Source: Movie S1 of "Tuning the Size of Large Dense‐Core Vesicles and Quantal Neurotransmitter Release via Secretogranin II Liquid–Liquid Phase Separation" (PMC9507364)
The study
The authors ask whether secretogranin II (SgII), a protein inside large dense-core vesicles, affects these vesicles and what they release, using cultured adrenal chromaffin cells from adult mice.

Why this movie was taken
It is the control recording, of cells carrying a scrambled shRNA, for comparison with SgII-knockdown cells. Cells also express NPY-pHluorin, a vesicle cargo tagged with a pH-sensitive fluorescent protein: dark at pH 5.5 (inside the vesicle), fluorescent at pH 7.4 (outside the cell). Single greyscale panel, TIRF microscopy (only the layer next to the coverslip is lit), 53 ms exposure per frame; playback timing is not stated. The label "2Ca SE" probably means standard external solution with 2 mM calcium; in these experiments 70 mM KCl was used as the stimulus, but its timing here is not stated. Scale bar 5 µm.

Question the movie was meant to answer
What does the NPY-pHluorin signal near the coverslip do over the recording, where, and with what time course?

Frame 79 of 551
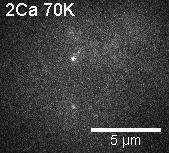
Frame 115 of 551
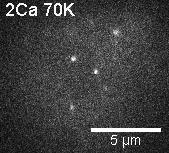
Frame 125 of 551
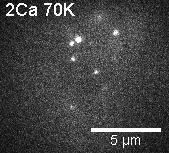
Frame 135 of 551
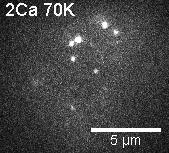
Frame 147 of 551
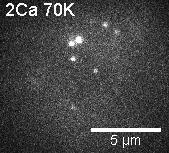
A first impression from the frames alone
The rise speed of a vesicle's NPY-pHluorin signal may predict how long it keeps the cargo. Seen, taking the timings in the notes together: sites that reach strong signal within 1-2 frames tend to lose it soon. Examples are frame 83 (about 0.2 s), 133 (about 0.6 s), 234 (about 0.5 s), 262 (about one frame), 337 (under 0.5 s), 439 (about 0.5-0.7 s) and 452 (about 0.25 s). Sites that brighten over several frames tend to hold it: the vesicle lit by 79 (about 25 s), 87-91 (many seconds), 120-125 (over 2 s), 161-168 (over 2 s) and 192-199 (about 10 s). The soft lower-left and lower-right sites fit less well. Times assume consecutive 53 ms frames. Established: protons pass even a narrow pore quickly, so a rise over 0.2-0.35 s is slow for simple neutralisation. Inference: one early property, such as initial pore size, lumenal buffering or slow swelling of the granin core, may set both neutralisation and cargo escape. That would make rise time an early readout of fate. The notes describe rises and losses separately and do not link them.

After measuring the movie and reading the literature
Slowly brightening vesicles tend to stay lit longer
In two cells, 20 of 23 secretory vesicles that lit up slowly after fusion stayed lit for at least half a second, against 9 of 31 that lit up fast, but part of this comes from how the two times are measured and the movies cannot show the cause.

When a chromaffin vesicle fuses, its acid interior is neutralised and NPY-pHluorin lights up; the spot darkens when the peptide leaves, or when the vesicle reseals and re-acidifies. The first reader proposed that vesicles that light slowly hold cargo longer. The decisive tests, a pore-permeant dye, faster imaging, unclipped stacks and many cells, cannot be run on these files, so any cause is untested.

I detected events automatically and measured rise and dwell for each. In the control cell, 30 events give Spearman 0.77, stable to leaving out any event and to dropping overlapped ones (0.81). Of events rising in 1.5 frames or more, 15 of 16 stayed lit at least 10 frames, against 5 of 14 faster ones; in the knockdown cell 5 of 7 against 4 of 17 (cut chosen afterwards). Most of the reader's examples measure as described, but event 120 is contaminated by a neighbour and events such as 173 and 239 rise fast and last.

Three results narrow the claim. A vesicle that empties in two frames cannot show a slow rise: simulated independent times still give 0.34 and 0.20, which both cells exceed (p=0.0007, 0.018), and a leak from the moment of opening gives 0.56 and 0.47, which only the control exceeds (p=0.033; knockdown 0.21). Second, among events lasting 15 frames or more no relation is detectable (pooled p=0.22). Third, the knockdown correlation falls to 0.31 at higher detection thresholds. On the other side, events with a clear plateau, which pure leak does not predict, keep the correlation (0.75, n=21; 0.59, n=17), and lightly clipped events and rim pixels keep it too. So rise speed sorts brief from sustained events coarsely; it is not shown to be a graded readout.

A narrow pore would slow both protons and peptide, and in the control slow risers also fade slowly (0.58); in the knockdown they do not (0.08). Core swelling, granule type, vesicle size and resealing remain open. Dwell is shorter in the knockdown cell with unchanged rise, but that is one cell each.

The source paper analyses amplitude and full-fusion ratio here; its example traces run from spike to plateau without kinetics, and Figure 2 tests the pore with dextran. In beta cells, restricted pores that delay peptide release after neutralisation are established. What is left is a per-event association in 54 events of two cells: a new case of a known kind.

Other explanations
Coupling alone (truncation or leak): for, nulls up to 0.56, knockdown inside the leak null, nothing above 15 frames; against, control exceeds both nulls, plateau events keep the correlation; ~30%.
Granin core swelling or buffering: would slow neutralisation and retain cargo; untestable here. Knockdown cell has shorter dwell (6.9 v 17.2 frames, p=0.028), faster fall (2.0 v 4.5, p=0.0003), same rise (p=0.47), one cell each, so no SgII effect can be claimed; unchanged rise speaks against a core that sets both; ~15%.
Vesicle size: the paper's EM shows knockdown vesicles 16% smaller (Fig. 2J), compatible with shorter dwell; against, amplitude is unrelated to rise (-0.05) or dwell (0.21) in the control, a weak test given clipping and depth; ~10%.
Axial approach of an already neutral compartment: possible for ramps (531, 196, knockdown 493); spots mostly shift <0.5 px and keep their width; axial motion itself is not measured; ~10%.
Resealing and re-acidification may end long events, so dwell is not cargo retention: not excluded, no test possible.
Display clipping, amplitude, recording time: tested, not the main cause. Bleaching: not separately measured; several spots persist for seconds.

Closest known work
Nearest: PMC6557626 (opened in passages; Epac2, beta cells). Same: NPY flash read as proton flux through a restricted pore, its duration as NPY release time (mean 0.87 s); cAMP lengthens it, and ATP current spikes rise and decay more slowly together. Differs: condition averages; no per-event link of brightening speed to release time in the passages read. Left as new: the per-event rise/dwell association in 54 events of two chromaffin cells.
PMC4474633 (opened): fits separate constants for brightening and release per NPY-labelled granule; no link in the passages read.
PMC3220683 (opened; mouse chromaffin amperometry): foot duration correlates with binned spike area, read as vesicle size; related link, other readout.
PMC5814729 (opened): NPY-pHluorin event duration unchanged without CgA/B; no rise times in passages read.
PMC5661106 (opened): VAMP2-pHluorin durations split into full fusion and kiss-and-run.
PMC10681989 (opened): cites syt1 granules collapsing fast and syt7 granules releasing slowly.
PMC7426247 (syt7 slows discharge): not available.

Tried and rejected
Clipping, amplitude, width, time, neighbour overlap, single influential events: none removes the control correlation. Truncation null: rejected in both cells on all events, but p=0.078 (knockdown, >=5 frames) and 0.056 (control, >=10). Leak null: rejected only in the control, p=0.033. Within-movie permutation pooled over cells: dwell >=5 rho 0.57 p=0.0003; >=10 0.51 p=0.007 (10-90% rise 0.44 p=0.025); >=15 0.29 p=0.22 (10-90% 0.11 p=0.66). Cloud at onset as a mark of fast release: no correlation (-0.17 with dwell, -0.18 with rise, control). Spot shift v rise 0.42 in the control (includes contaminated event 120), 0.20 in the knockdown. Knockdown dwell also correlates with spot width (0.54, p=0.006), and rise there trends with time (0.39, p=0.056); knockdown partial correlation 0.47. First measuring script failed on one-frame spikes and was fixed. Event threshold and the slow/long cut were set after seeing data; measurement was automatic but not blinded; p values treat vesicles of one cell as independent.

